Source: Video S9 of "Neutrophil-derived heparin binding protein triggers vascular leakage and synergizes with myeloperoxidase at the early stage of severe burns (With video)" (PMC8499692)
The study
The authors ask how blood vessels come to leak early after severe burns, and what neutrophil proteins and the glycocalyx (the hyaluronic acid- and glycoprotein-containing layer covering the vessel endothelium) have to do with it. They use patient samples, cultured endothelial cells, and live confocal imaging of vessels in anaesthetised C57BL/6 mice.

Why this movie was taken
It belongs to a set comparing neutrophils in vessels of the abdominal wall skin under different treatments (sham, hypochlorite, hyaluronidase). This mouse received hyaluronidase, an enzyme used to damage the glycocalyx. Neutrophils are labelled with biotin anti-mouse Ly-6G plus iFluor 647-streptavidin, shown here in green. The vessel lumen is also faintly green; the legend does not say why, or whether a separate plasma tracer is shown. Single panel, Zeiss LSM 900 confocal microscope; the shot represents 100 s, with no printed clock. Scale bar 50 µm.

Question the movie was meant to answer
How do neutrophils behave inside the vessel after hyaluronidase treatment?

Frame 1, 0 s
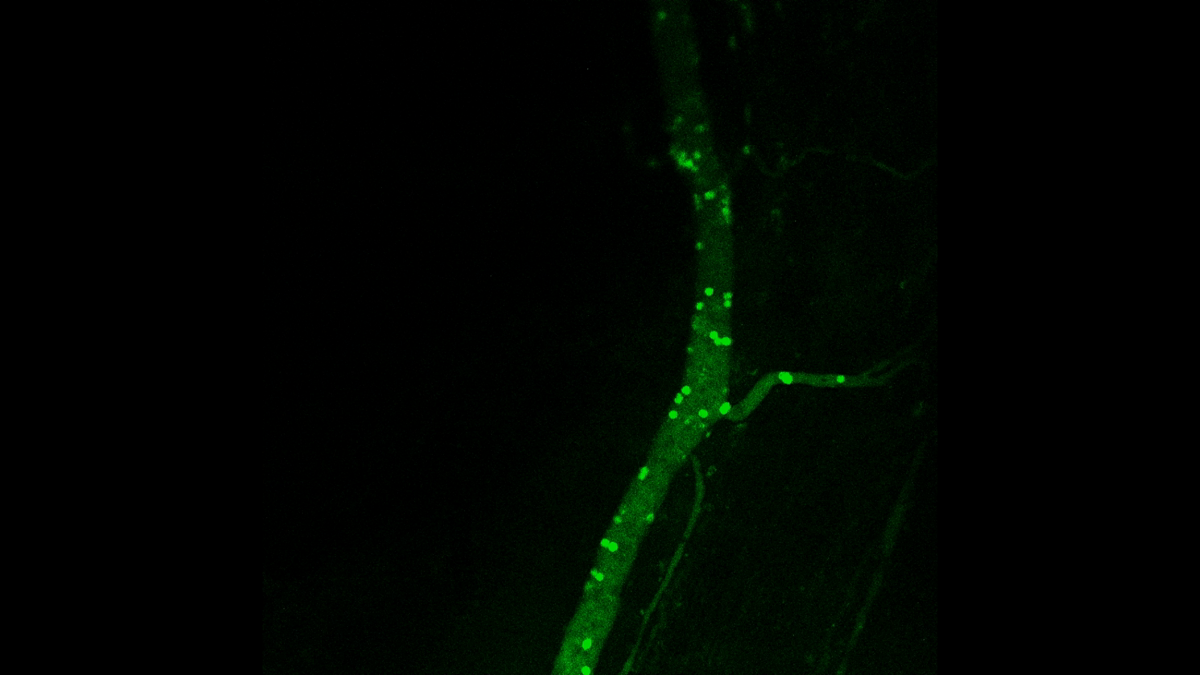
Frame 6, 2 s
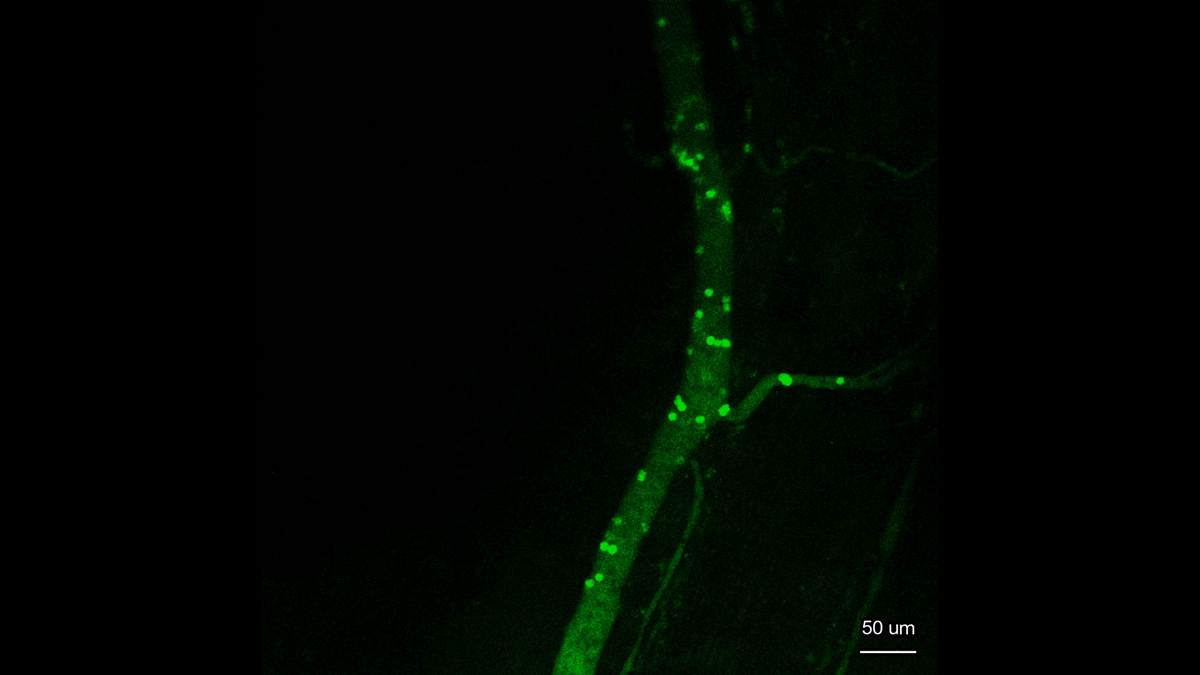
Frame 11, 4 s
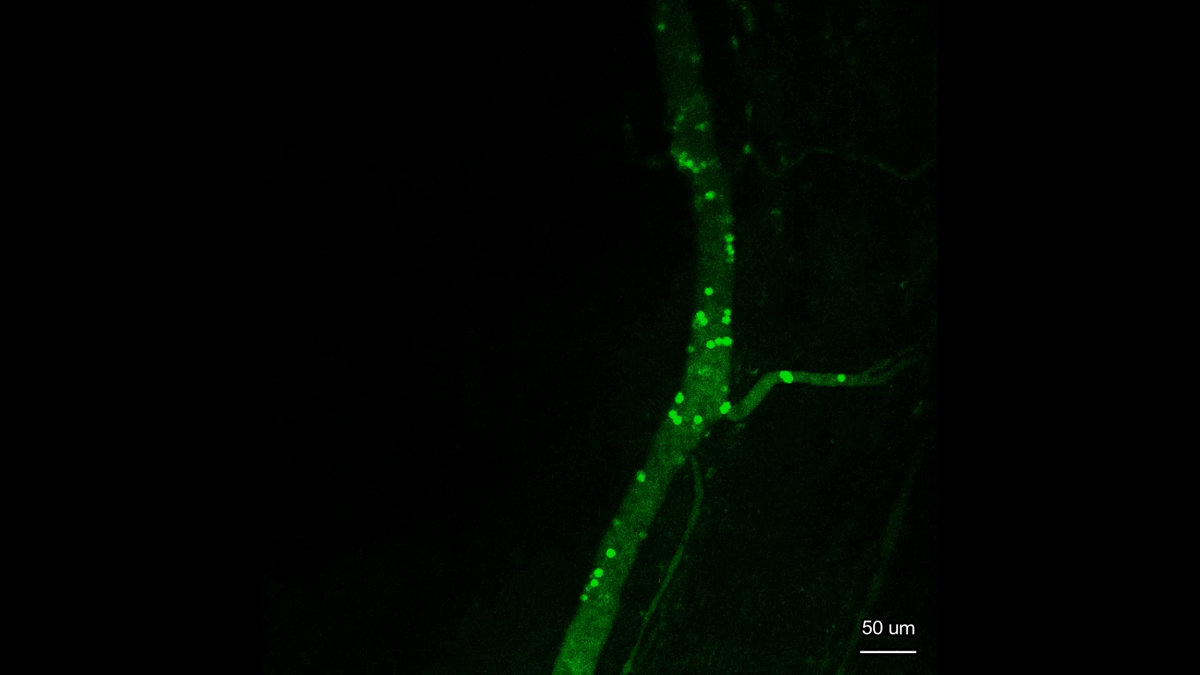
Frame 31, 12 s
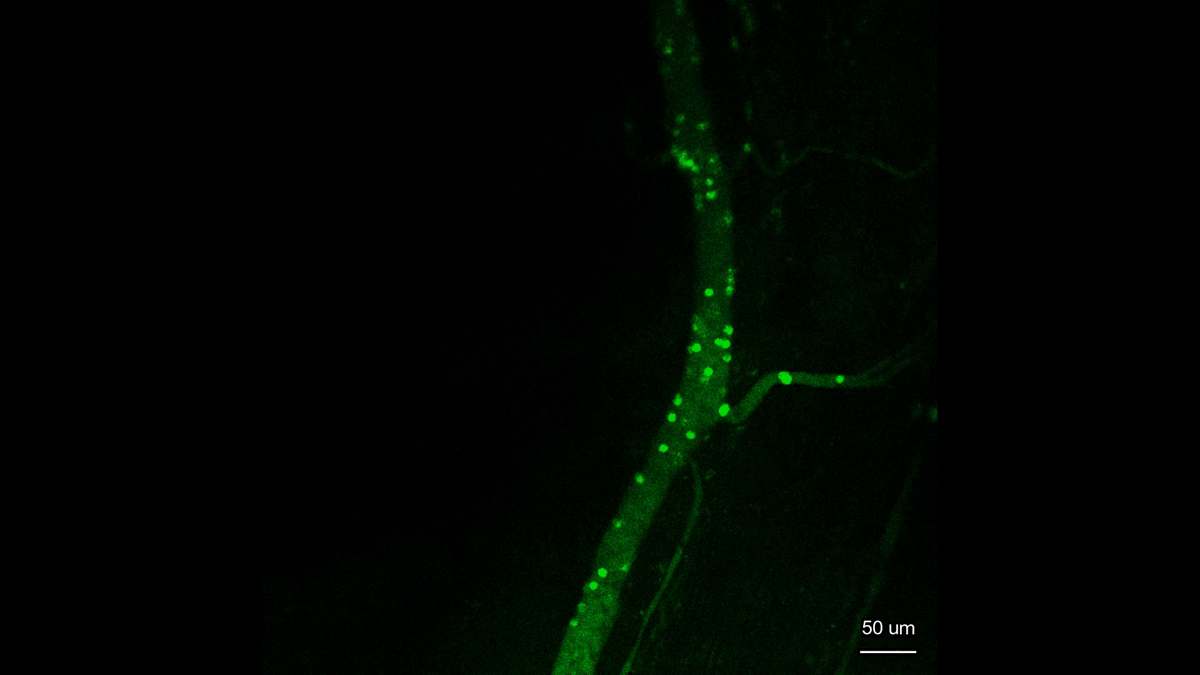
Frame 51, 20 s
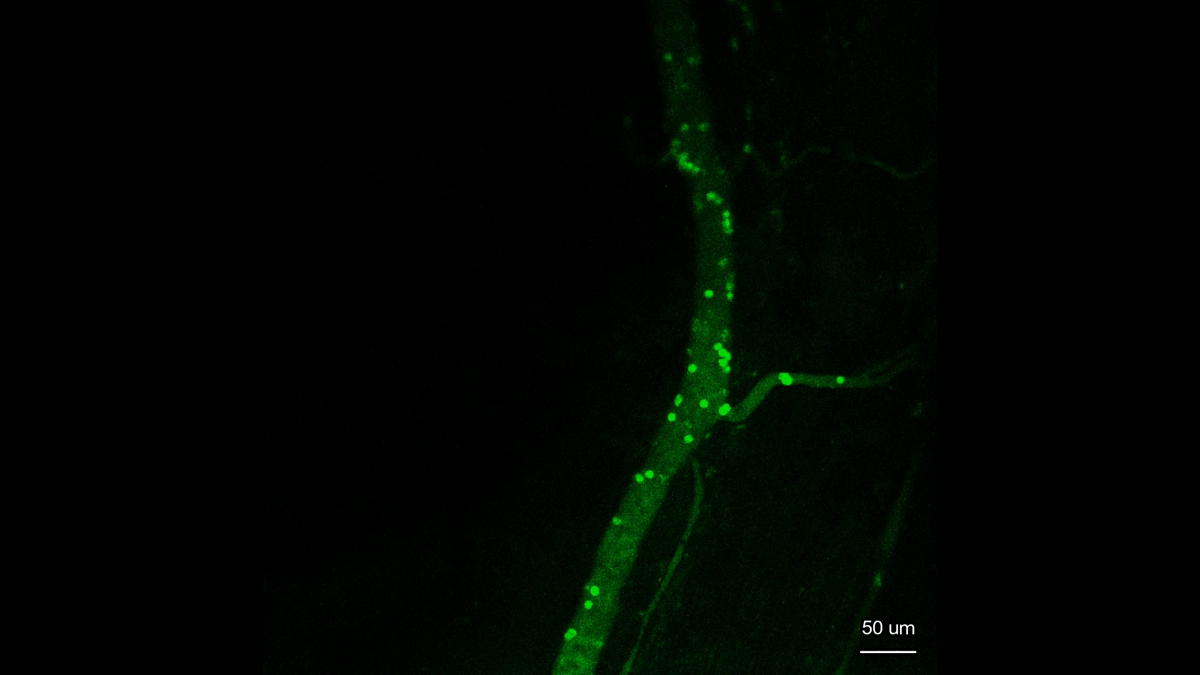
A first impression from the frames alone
The 'fixed' doublet in the side branch slowly turns from along the vessel to across it. The notes treat these neutrophils as immobile. In the close-ups the doublet lies along the branch axis in the first ~20 s. It becomes compact by about 30-48 s, shows a second lobe on the outer side by about 57 s, and looks like two lobes stacked across the lumen by 74-100 s. Its centre hardly moves. Neutrophils crawl on integrins even without strong flow, so this reorientation could be one cell crawling around another, or one cell moving onto the outer wall as an early step toward exit. That would argue against purely passive cells in stalled plasma. The crawling explanation is inference; slow passive turning in weak flow, or a focus change, is also possible.

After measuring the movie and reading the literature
A stuck white-cell clump slowly changes its slant
In one movie of a mouse skin vessel after hyaluronidase, one bright neutrophil clump (probably two cells) stuck in a side branch slowly changes over 100 s from slanted to straight across the vessel, but a single image plane cannot tell active crawling from passive turning or a gradual focus shift.

The paper describes neutrophils after hyaluronidase simply as adhering. One clump in a side branch seemed to turn. No z-stack, wall marker, integrin block or flow measurement exists here, so cause cannot be settled, and everything below concerns 1 clump in 1 mouse.

The turn is real in projection. Over 52 independent images the long axis goes from 37±3° to 97±6°, with the same trend at four thresholds. A two-disc fit gives 31° to 96° while the branch axis stays near 7°. It therefore starts oblique, not along the branch, and ends across it. Relative to an adherent neighbour, which the branch walls follow within about 0.4 px, the upper lobe shifts about 3 µm while the lower moves 1-2 px. The area fits two cells, but the lobes saturate and never separate.

A faint glow also appears outside the outer wall from about 57 s, 3.5 to 20 grey levels, then 15; the inner side and right wall stay flat. The half-bright edge does not move out, so wall entry is weakly supported.

Could focus drift do it? Evidence is mixed. For drift: the branch loses nearly half its brightness while the venule hardly changes; the turn is largest when dimming is largest; time and brightness are collinear (r -0.91). Against: time, not brightness, carries the joint regression (t 7.7 vs -0.5); in 9 early images of near-constant brightness the lobe offset already shifts (p 0.002), though the angle trend there is not significant (p 0.11). Ten of ten brightness-matched pairs turn the same way and lumen width is constant. Real movement is favoured at about 65%, drift about 35%.

Controls are thin. Two of two elongated HOCl pairs turn by only 3° in 80 s, but that field does not dim steadily, so they do not test focus drift. The sham movie has no comparable pair. No effect of hyaluronidase can be claimed.

If movement is real, its cause is open: slow motility, passive pivoting, or one cell changing shape. About 2 µm/min is far below published crawling of 10.4 µm/min, and under 5 µm would be classed as stationary.

Crawling in small skin vessels is known (the nearest paper opened). Figures 4, 5 and 6 and the supplement text do not report this event. It is a small new case of a known kind: adhered need not mean motionless, but this clump alone cannot prove it.

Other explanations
(1) Focus drift through a stationary tilted clump (about 35%). FOR: branch dims about 45%, venule only about 10-17%; the neighbour cell dims; the turn is largest while dimming is largest; short-term dimming correlates with angle at thresholds 120 and 150 (r -0.32 to -0.42, at most about 16° of 60°). AGAINST: no such correlation at 180 and 205; lobe offset moves before dimming; constant lumen width; neighbour and inner side do not broaden. Breathing may not move focus in the same direction as slow drift, so not excluded. (2) Passive turning of a tethered clump in weak flow (about 15%, part of the 65%). FOR: small, slow, in place. Flow direction not measured; if the branch drains into the venule the lobe moved upstream, against this (inference). (3) One polarised cell pivoting or rounding (about 10%, part of the 65%). FOR: lobes not resolved. AGAINST: area about 2.4 median cells. (4) Start of exit through the outer wall (about 10%, a subset of active motion). FOR: one-sided glow, faint edge about 1.5 µm further out. AGAINST: the glow falls again from 20 to 15 and the half-bright edge does not move out (31.43→31.56 px at level 100); defocus of the upper lobe would also give a glow. (5) Rigid drift or rotation, bleaching, threshold: drift too small and branch axis constant within 1°; trend at four thresholds.

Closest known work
Nearest: PMC4192594 (opened). Same: neutrophils held and moving inside small mouse skin vessels, with and against flow, through β2 and α4 integrins. Differs: S. aureus bead, true crawling in many cells, no hyaluronidase; no pair rearrangement in the passages read. Left as new: only one clump changing arrangement in place after hyaluronidase, mechanism unknown. PMC4007766 (opened): crawling 10.4 µm/min, stop-start cells; displacement under about 5 µm counts as stationary, so this 3 µm shift would too. PMC10503216 (opened): cultured endothelium, crawling with or against flow, all directions without flow. PMC6456621 (opened): exit hotspots. PMC3603207 (opened): intraluminal crawling measures. PMC10909409 (opened): hyaluronidase did not change neutrophil adhesion or dwell in glomeruli, where static and crawling cells both occur. PMC10407253 (search listing only): adhered neutrophils promote exit of later ones; not opened.

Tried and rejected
A check failed (library argument). A check printed nothing; the registration was redone in a check. Two-Gaussian fits gave amplitudes at the bound from saturation and were replaced by disc fits. Registration on the oblique left limb alone cannot see drift along its axis. Other turning objects were rejected by the same rules: S9 junction clump (104°, area CV 0.44) and S7 clump (-74°, area CV 0.26, moves 5 px), where cells probably exchange, and two near-round S8 objects (-258°, -211°; axis ratios 1.35 and 1.21), where angle is meaningless. Flow in the branch cannot be measured at 2 s spacing.

